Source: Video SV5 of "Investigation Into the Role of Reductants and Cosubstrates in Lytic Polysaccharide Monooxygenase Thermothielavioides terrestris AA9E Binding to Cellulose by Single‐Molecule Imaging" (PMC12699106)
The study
The authors image single fluorescent molecules of TtAA9E, a copper-dependent fungal enzyme that cleaves cellulose oxidatively, on purified algal (Cladophora) cellulose fibrils, and test how reductants, cosubstrates and copper affect binding. No living cells are filmed.

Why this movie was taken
It is part of the copper test. The enzyme was treated with EDTA to strip its copper (apo-TtAA9E). It is imaged at pH 5 in an oxygen-scavenging buffer (glucose oxidase, catalase, glucose, Trolox) with 10 mM EDTA and 1 mM ascorbic acid as reductant; a companion movie of the same field lacks ascorbic acid. Single grey channel, TIRF microscopy: signal is the Cy5 label on the enzyme, excited at 637 nm, near the coverslip. The cellulose itself is unlabelled. The illuminated area is about 50 µm across. Camera exposure was 1 s per image; the file repeats frames, and no clock or scale bar is visible in the frames supplied.

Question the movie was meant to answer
With copper stripped and a reductant present, does the enzyme bind cellulose, where, and does this change over time?

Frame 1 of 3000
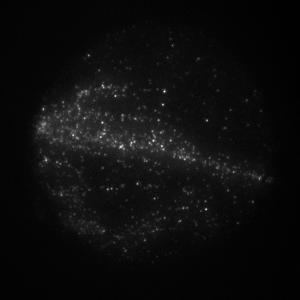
The apo-enzyme is already bound along the cellulose at the start of the movie, so the stripped protein can still find its substrate. TtAA9E is a fungal lytic polysaccharide monooxygenase. Normally, a pair of histidines holds a copper ion on its flat binding face; a reductant converts Cu(II) to Cu(I), and the enzyme then uses O2 or H2O2 to break chains on the crystalline surface. In other LPMOs, reduced copper tightens binding to cellulose. Here EDTA should keep the site empty and the oxygen scavengers should remove cosubstrate, so little or no cleavage is expected. Any effect of ascorbic acid on binding would then probably not act through the active-site copper.

Cy5-labelled enzymes appear as separate points lined up along otherwise invisible fibrils. They are densest on a broad bundle that narrows as it crosses the field, and sparser on strands branching from it and on a fainter, looser network below. The brightest points may be several enzymes close together or molecules with more than one dye. Scattered points between fibrils are probably enzymes stuck to glass or on thin stray fibrils. One exposure cannot separate long-lived binding from brief visits; later frames must show whether the same sites stay occupied, exchange or bleach.

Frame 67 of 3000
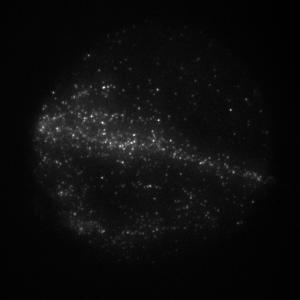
The apo-enzyme population is turning over molecule by molecule while the fibrils stay about equally occupied, as expected if arrivals and losses are near balance. On the thin strand below the main bundle, a bright pair present at the start disappears partway through, and new points later light up elsewhere on the same strand. Another molecule appears beneath the bundle and then stays put for about fifty frames, to the end of the interval. Several points within the bundle remain throughout, so some binding is long-lived even without copper. It probably relies on contacts between the flat binding face and the crystalline chains, such as aromatic stacking and hydrogen bonds.

Loosely held cellulose already moves with enzyme on it. A diagonal row appears briefly between the thin strand and the bundle, the strand hanging from the upper branch swings to a new slant, and strands in the lower network change course. Some points therefore come and go because their fibril leaves the thin illuminated layer.

Other losses could be desorption, bleaching or Cy5 blinking. Bleaching cannot explain new points. The points I can follow show no clear sliding; LPMOs imaged on nanocrystals elsewhere were also immobile while bound (PMC5638905).

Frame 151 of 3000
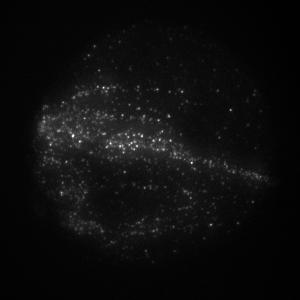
The apo-enzyme keeps exchanging on the cellulose, and several newly bound molecules now hold on. A bright point appears early near the broad end of the main bundle and a second lights up beside it soon after; both stay put to the end, for over sixty frames. Others settle on the narrowing arm and on the sparse cellulose below and remain. Meanwhile, a molecule in the bundle's upper part that was present from the start of the interval is lost only near the end, while a bright pair on the arm also vanishes. This spread of lifetimes probably reflects differences in local surface contact, though bleaching and blinking contribute, and ascorbic acid may itself alter Cy5 photophysics.

Along the upper branch, points continue in a row well past the bundle's edge and reappear at the same sites, so these scattered points probably sit on a thin fibril and not on glass. On the far side of the lower network, a loose strand curls into a hook, carrying its enzymes with it. Occupied fibrils still show no overall gain or loss beyond this turnover and movement.

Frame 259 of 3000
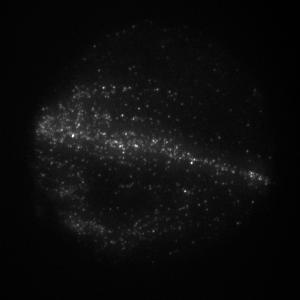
The apo-enzyme still exchanges all along the cellulose, but the bundle's middle now holds fewer bright points than at the start of this interval, a modest thinning within a still clearly occupied fibril. Dimmer molecules persist there, so the enzyme has not left that stretch. Desorption, bleaching, or one dye lost from a multiply labelled spot could each explain the drop.

Lifetimes remain widely spread. The bright molecule near the bundle's broad end dims by about a third for some ten frames, then recovers at the same place and holds, while its neighbour disappears. That dip fits one of several dyes blinking or a small tilt of the fibril, and does not require the enzyme to leave. A molecule where the bundle narrows stays throughout, over a hundred frames. Late on, a bright point appears on the sparse cellulose below and remains, and a cluster brightens near the arm's far tip. New binding therefore probably continues without copper, and ascorbic acid still produces no clear one-way change.

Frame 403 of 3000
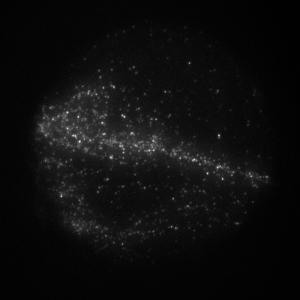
The apo-enzyme keeps renewing its coverage of the cellulose, and the thinning I noted in the bundle's middle now looks like turnover: bright points returned there midway before giving way again to a dense row of dimmer molecules. The broad end's upper part brightens by the close, but this is too little to call a redistribution.

Above the bundle, a molecule gained a close neighbour early, and both stayed for over a hundred and twenty frames. New molecules below the bundle and on the sparse cellulose near its broad end appear midway and persist. Yet the long-lived molecule where the bundle narrows is lost late, after some 270 frames at one site, as is the one on the lower cellulose somewhat earlier; both had been fixed in place, so abrupt desorption or bleaching fits better than sliding.

Because bleaching alone should deplete the signal, sustained occupancy probably reflects resupply from solution, with some dye recovery. Copper-free binding thus continues with ascorbic acid present, though its specific effect needs the companion movie.

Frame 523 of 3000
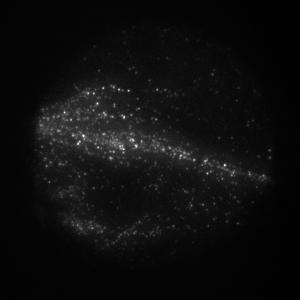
The apo-enzyme is still being resupplied to the cellulose, and a fibril between the upper branch and the main bundle fills again. Its row of molecules was visible at the start of the movie, faded, and from early in this interval stands out once more from the darker gaps on either side; by the end several bright molecules also line the upper branch. Repeated binding along the same line favours specific attachment to thin, otherwise invisible fibrils over random sticking to glass.

The close pair above the bundle, noted earlier, is still in place, so those sites have stayed occupied together for about 250 frames. Copper is therefore probably not needed for long residence, though replacement at a favoured site could look the same. Elsewhere, an isolated molecule well above the arm disappears early and another fades out midway.

The bundle's middle gains bright molecules late, and the broad end stays at least as densely decorated as before. Exchange is thus uneven from place to place without a lasting redistribution.

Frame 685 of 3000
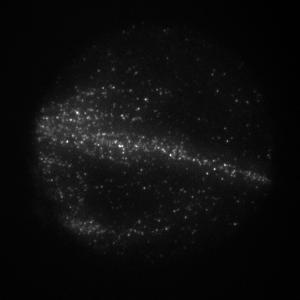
Loosely held cellulose keeps moving while the apo-enzyme stays bound to it, so some spot changes reflect substrate motion as well as exchange. Below the bundle's broad end, a curved, enzyme-decorated strand comes in and out of view and changes position. The sloping strand on the lower network shifts too, and late in the interval a short smeared arc forms on the row above the bundle. Probably these are fibril segments swinging through the thin illuminated layer, so disappearances there cannot simply be counted as desorption.

On firmly held cellulose, turnover continues. A site in the bundle's middle brightens in one step midway, becoming a close pair, while at almost the same moment the pair above the bundle loses one member after about 330 frames together. Such single steps fit individual labels arriving, or leaving or bleaching. A molecule between the upper branch and the bundle arrives about a third of the way in and holds, apart from a brief dip, for over a hundred frames.

The broad end dims somewhat and the upper branch loses bright molecules late, but copper-free binding overall shows no sustained decline.

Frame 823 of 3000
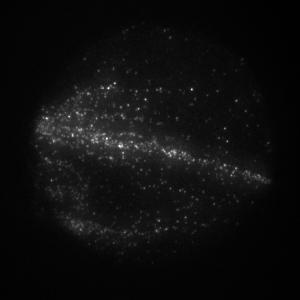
The apo-enzyme combines very long and very short stays on the same cellulose, with no net loss. The bright pair in the bundle's middle remains throughout, now over 200 frames, and the molecule between the bundle and upper branch has held for about 250. The latter dims for a few frames at a time and returns at the same place and brightness, as expected if its Cy5 blinks. By contrast, an isolated molecule just above the bundle is seen for only about ten frames. Contact quality probably differs from site to site, though replacement at a favoured site could mimic the long stays.

New binding continues. Bright molecules return to the upper branch's tip, so its earlier loss was temporary. Late on, another appears far out along the row extending from that branch and stays, further evidence for a thin fibril there. Where the bundle narrows, a slanted line of molecules becomes a dense cluster, while two bright molecules on the arm beyond are lost by the end.

The smeared arc shifts, then resolves into separate points, which fits a loose fibril segment settling. Below the broad end, curved strands still move, so losses there remain ambiguous.

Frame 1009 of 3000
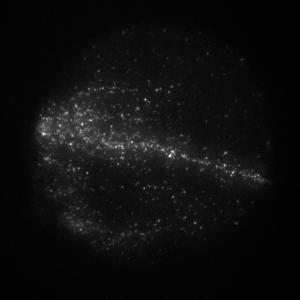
The apo-enzyme still renews its coverage, and even its long stays prove finite. The bright pair in the bundle's middle lasts most of the interval, then dims in two steps, ending some 350 to 370 frames after it formed. What remains is about the brightness the site had before the pair appeared, so single labels left or bleached while another stayed. The molecule between the bundle and upper branch is still in place after roughly 440 frames, and gains a close neighbour at the end. The dense cluster where the bundle narrows persists throughout, probably on a favoured patch of cellulose.

The upper branch loses its bright tip, brightens near its base and then near its tip again, and ends as an even row of dim molecules. That repeated refilling fits exchange from solution, with some blinking.

The broad end finishes more densely decorated while the bundle's decorated middle stays narrow. Because the lower strands again change outline, loose fibrils shifting within the illuminated layer could contribute; uneven rebinding is the alternative.

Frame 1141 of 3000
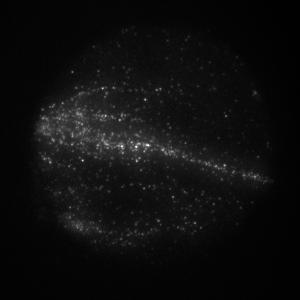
The apo-enzyme fills again the fibril between the upper branch and the main bundle. Its row, thinner for several hundred frames, gains molecules from about halfway, and by the end stands clear with a darker gap between it and the bundle. Since the row gains molecules over many images and keeps them, continued binding from solution is the likeliest cause, though a loose fibril settling closer to the coverslip could contribute.

Elsewhere turnover is local. The broad end loses some of its brightest molecules and finishes more diffuse, so its earlier gain was temporary. The cluster where the bundle narrows holds until near the end, then loses its brightest member and dims abruptly; at almost the same time, bright molecules appear at new sites in the bundle's middle and are still there at the close. Nothing shows molecules passing between the two places, so separate losses and arrivals, or a shift of one bundle segment, fit better than sliding.

The molecule between the bundle and upper branch quickly loses its new neighbour but itself persists, now about 575 frames. Such stays without copper suggest that surface contacts are sufficient, unless replacement at that site mimics them.

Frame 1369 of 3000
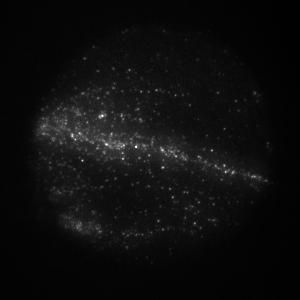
The apo-enzyme still lines the cellulose without net loss, but loose fibrils seem to be reshaping parts of that pattern. An enzyme-decorated curve inside the bundle's middle straightens over the first half. From midway, bright molecules settle nearer the broad end and hold; by the end they form a sloping line continuous with the middle. New binding on one fibril explains the lasting points, while a strand moving closer to the coverslip could sharpen the line.

Of the bright molecules that had just appeared in the bundle's middle, one stays throughout, over 230 frames; its neighbours dim or vanish early. A molecule where the bundle narrows lights up late and also holds. The isolated molecule between the bundle and upper branch is lost in a single step early on, after about 600 frames, as expected when one enzyme leaves or its last dye bleaches.

The row between the branch and the bundle becomes patchier, although a bright pair on it persists from late in the interval. Its filling was therefore partly reversible, consistent with exchange, bleaching or fibril movement.

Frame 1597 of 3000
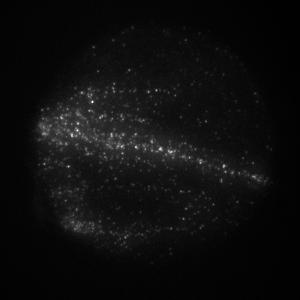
The apo-enzyme keeps binding without net loss about halfway through the movie, with no progressive effect of ascorbic acid. The point in the bundle's middle remains at one site for more than 450 frames, though it flickers; replacement there could mimic one long stay. The bright molecule where the bundle narrows likewise persists, and another appears near the upper branch's base after midway and holds at steady brightness.

The bright pair on the row between branch and bundle dims within about seventy frames, while fainter molecules stay or join along the row. This suggests the fibril remains available as individual labels leave, bleach or blink. The sloping line in the bundle also loses contrast, so that pattern was temporary.

Below the broad end, a short row of molecules curves down toward the lower network early in the interval. The curved part then fades while the straight part stands out more clearly and largely persists. Its coordinated change probably reflects a loose fibril swinging within the illuminated layer, although fresh binding could contribute.

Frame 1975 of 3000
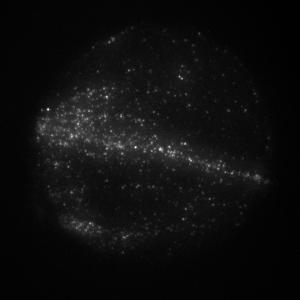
The apo-enzyme population still replaces itself on the cellulose, and the upper part of the broad end becomes more densely decorated. Early in the interval, molecules fill the space between the upper branch's base and the bundle, raising the number of distinct points there by roughly a quarter, and by the close they form an almost continuous fan. Since no matching loss spreads from neighbouring fibrils, fresh binding to fine fibrils there is likely, though loose strands settling toward the coverslip could contribute.

Residence times remain uneven. One bright molecule in the bundle's middle stays at its site throughout, nearly 400 more frames, and another in the broad end does so until it dims near the close. Undetected replacement could mimic such stays. The molecule near the upper branch's base gains a bright neighbour, then both are gone within about 120 frames. A bright pair on the row between branch and bundle appears midway and soon breaks up.

The far side of the lower network ends with fewer points, so coverage is shifting locally rather than rising or falling everywhere.

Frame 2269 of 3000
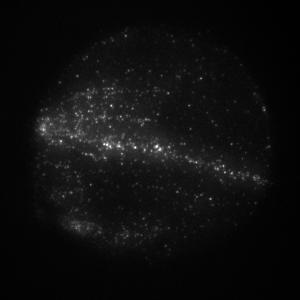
The apo-enzyme remains bound in undiminished numbers at the broad end, but the cellulose beneath it is rearranging. The fan keeps about as many molecules as before, yet late in the interval they stop looking evenly spread: many line up along one slanted strand, which sharpens inside the fan and leaves a darker gap between it and the bundle. Over the same period, bright molecules gather in the bundle's middle and a short curved row becomes distinct just below it. Such coordinated changes probably reflect loose fibrils shifting within the illuminated layer, with exchange superimposed; desorption at one place and fresh binding at another could also contribute. I see no molecules moving between the two.

One bright molecule in the bundle's middle is at its site at every sampled moment for about 300 more frames, although replacement could mimic this. On the row between branch and bundle, one site brightens, flickers and then dims, which fits Cy5 blinking or repeated binding at a favoured spot. Copper-free binding therefore persists while its distribution keeps changing.

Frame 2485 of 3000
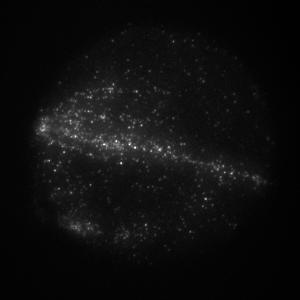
The apo-enzyme stays bound while loose cellulose bends beneath it. A slanted, enzyme-decorated strand inside the broad end's fan curves toward the bundle, straightens, curves again, then blurs into a field of dim molecules. Such reversible bending is better explained by a flexible fibril than by coordinated binding. Meanwhile the fan loses about a fifth of its distinct points by mid-interval and begins to recover them by the end, probably because cellulose leaves and re-enters the illuminated layer, with exchange on top. The short curved row below the bundle breaks into a few separate points, so it too was temporary.

On the bundle, exchange replaces a compact bright cluster in the middle with a broader population of mostly dimmer molecules. One bright neighbour is seen at its site throughout, over 200 frames. Just below, a faint site brightens more than twofold in one step near midway and holds for about 120 frames: a new molecule binding or a dye recovering both fit. Late in the movie, copper-free binding still shows no sustained loss with ascorbic acid present.

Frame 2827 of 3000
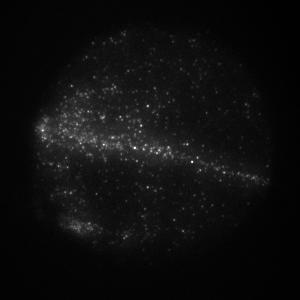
The apo-enzyme keeps binding near the movie's end, and the broad end's fan stays well decorated, though it loses about a fifth of its distinct points by the close. The slanted strand noted last time is no longer distinct, so the remaining molecules probably sit on several fine fibrils there, and loose cellulose may still contribute to the change.

Stays remain very uneven. One bright molecule in the bundle's middle is at its site throughout, while another lights up on the arm early and holds for about 260 frames, interrupted by brief dark moments. A bright point in the broad end is seen only once. On the row between branch and bundle, one site dims and then brightens again, fitting blinking or replacement.

Just below the bundle, the site that had brightened abruptly loses about a third of its signal in one step before midway, holds the lower level for roughly 190 frames, then goes dark in a second step at the very end. Two discrete losses support at least two labels at one spot, lost by desorption, bleaching or blinking. Without copper, turnover continues with no overall decline.

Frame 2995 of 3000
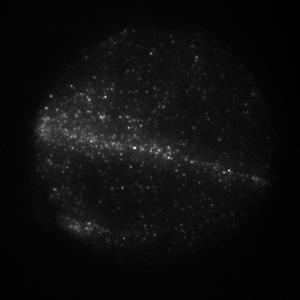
The apo-enzyme ends the movie still bound and still exchanging, with no one-way change that could be assigned to ascorbic acid. The broad end's fan keeps about the same number of distinct molecules as when the interval began, with only local reshuffling between the upper branch and bundle. New bright molecules settle near the fan's outer edge; one holds from midway to the end, about a hundred frames.

The bright molecule in the bundle's middle is seen throughout, while a nearby pair brightens midway and soon fades. On the arm, the long-stay site goes nearly dark more than once, each time only briefly, and returns at the same place and brightness. That pattern fits Cy5 blinking better than an enzyme leaving and being replaced. A slanted row near the fibril between branch and bundle shows clearly midway and again at the close, suggesting another thin fibril.

Overall, copper is probably not required for cellulose binding here, if EDTA left the site empty. Whether ascorbic acid alters binding requires comparison with the companion movie.

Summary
TtAA9E normally carries copper in a flat face that docks on crystalline cellulose. With EDTA present and oxygen scavenged, little cleavage is expected, so the movie mainly reports docking. The Cy5-labelled enzyme already decorates the main bundle, upper branch and lower network at frame 1, and still does at frame 2995. Real time is uncertain because the spacing between exposures is unknown; at least 600 images differ.

Individual points appear and vanish throughout, while the number of detected points changes by less than about 15% with no sustained fall. Bleaching alone would deplete the signal, so resupply from solution probably balances losses, with some blinking. Many points are brief; others hold their site for hundreds of frames without clear sliding, as reported for LPMOs elsewhere (PMC5638905). Local patterns reverse: the row between branch and bundle is present at frame 1, fades by about 350 and fills again by 1141, and the broad end's fan fills by about 1700, thins modestly after 2269, partly refills by about 2550 and thins again by 2827. Loose fibrils move from the first frames onward, contributing to these shifts.

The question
The movie answers this partly. The EDTA-treated enzyme clearly binds, and mainly to cellulose: detected points are about eight times denser on the bundle than on open glass at the start and over four times at the end. The main bundle is occupied throughout. Binding changes continually through turnover, without an overall one-way trend, although the far side of the lower network loses roughly a third of its points. In the companion recording of the same field without ascorbic acid, fewer points are detected and their number rises by nearly half before levelling off. The two recordings may differ in time since mixing and in display range, so this does not show an effect of ascorbic acid. In another LPMO, ascorbic acid did not enhance binding of the apo-enzyme (PMC5798298). The movie cannot separate desorption from bleaching and blinking, nor prove that every enzyme lacked copper.

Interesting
First, some sites may be favoured. A bright point stays at one place in the bundle's middle in every sampled image from about frame 1131 to the end. That is over 370 different images, so at least six minutes if each took 1 s. A dimmer point occupied the same place earlier. Surface defects or exposed crystal faces could prolong binding or attract replacements. Repeated occupancy is fairly sure, its cause is not. Two-colour enzyme and varied exposure spacing would separate residence, replacement and bleaching.

Second, nearby strands bend reversibly and the bundle's decorated middle changes width, narrower from about 700 to 1000 than at the start and broader again later. Fibrils may be gathering together or leaving the illuminated layer. Strand movement is likely; lasting compaction is not supported. Labelled cellulose with an enzyme-free control would test it.

Third, one site just below the bundle brightened in one step near frame 2366, lost about a third of its signal near 2630 and the rest near 2825. Two enzymes may have bound close together, but double labelling or blinking fits too. That at least two labels were present is fairly likely; counting bleaching steps on enzyme with one dye per molecule, at lower concentrations, would help.

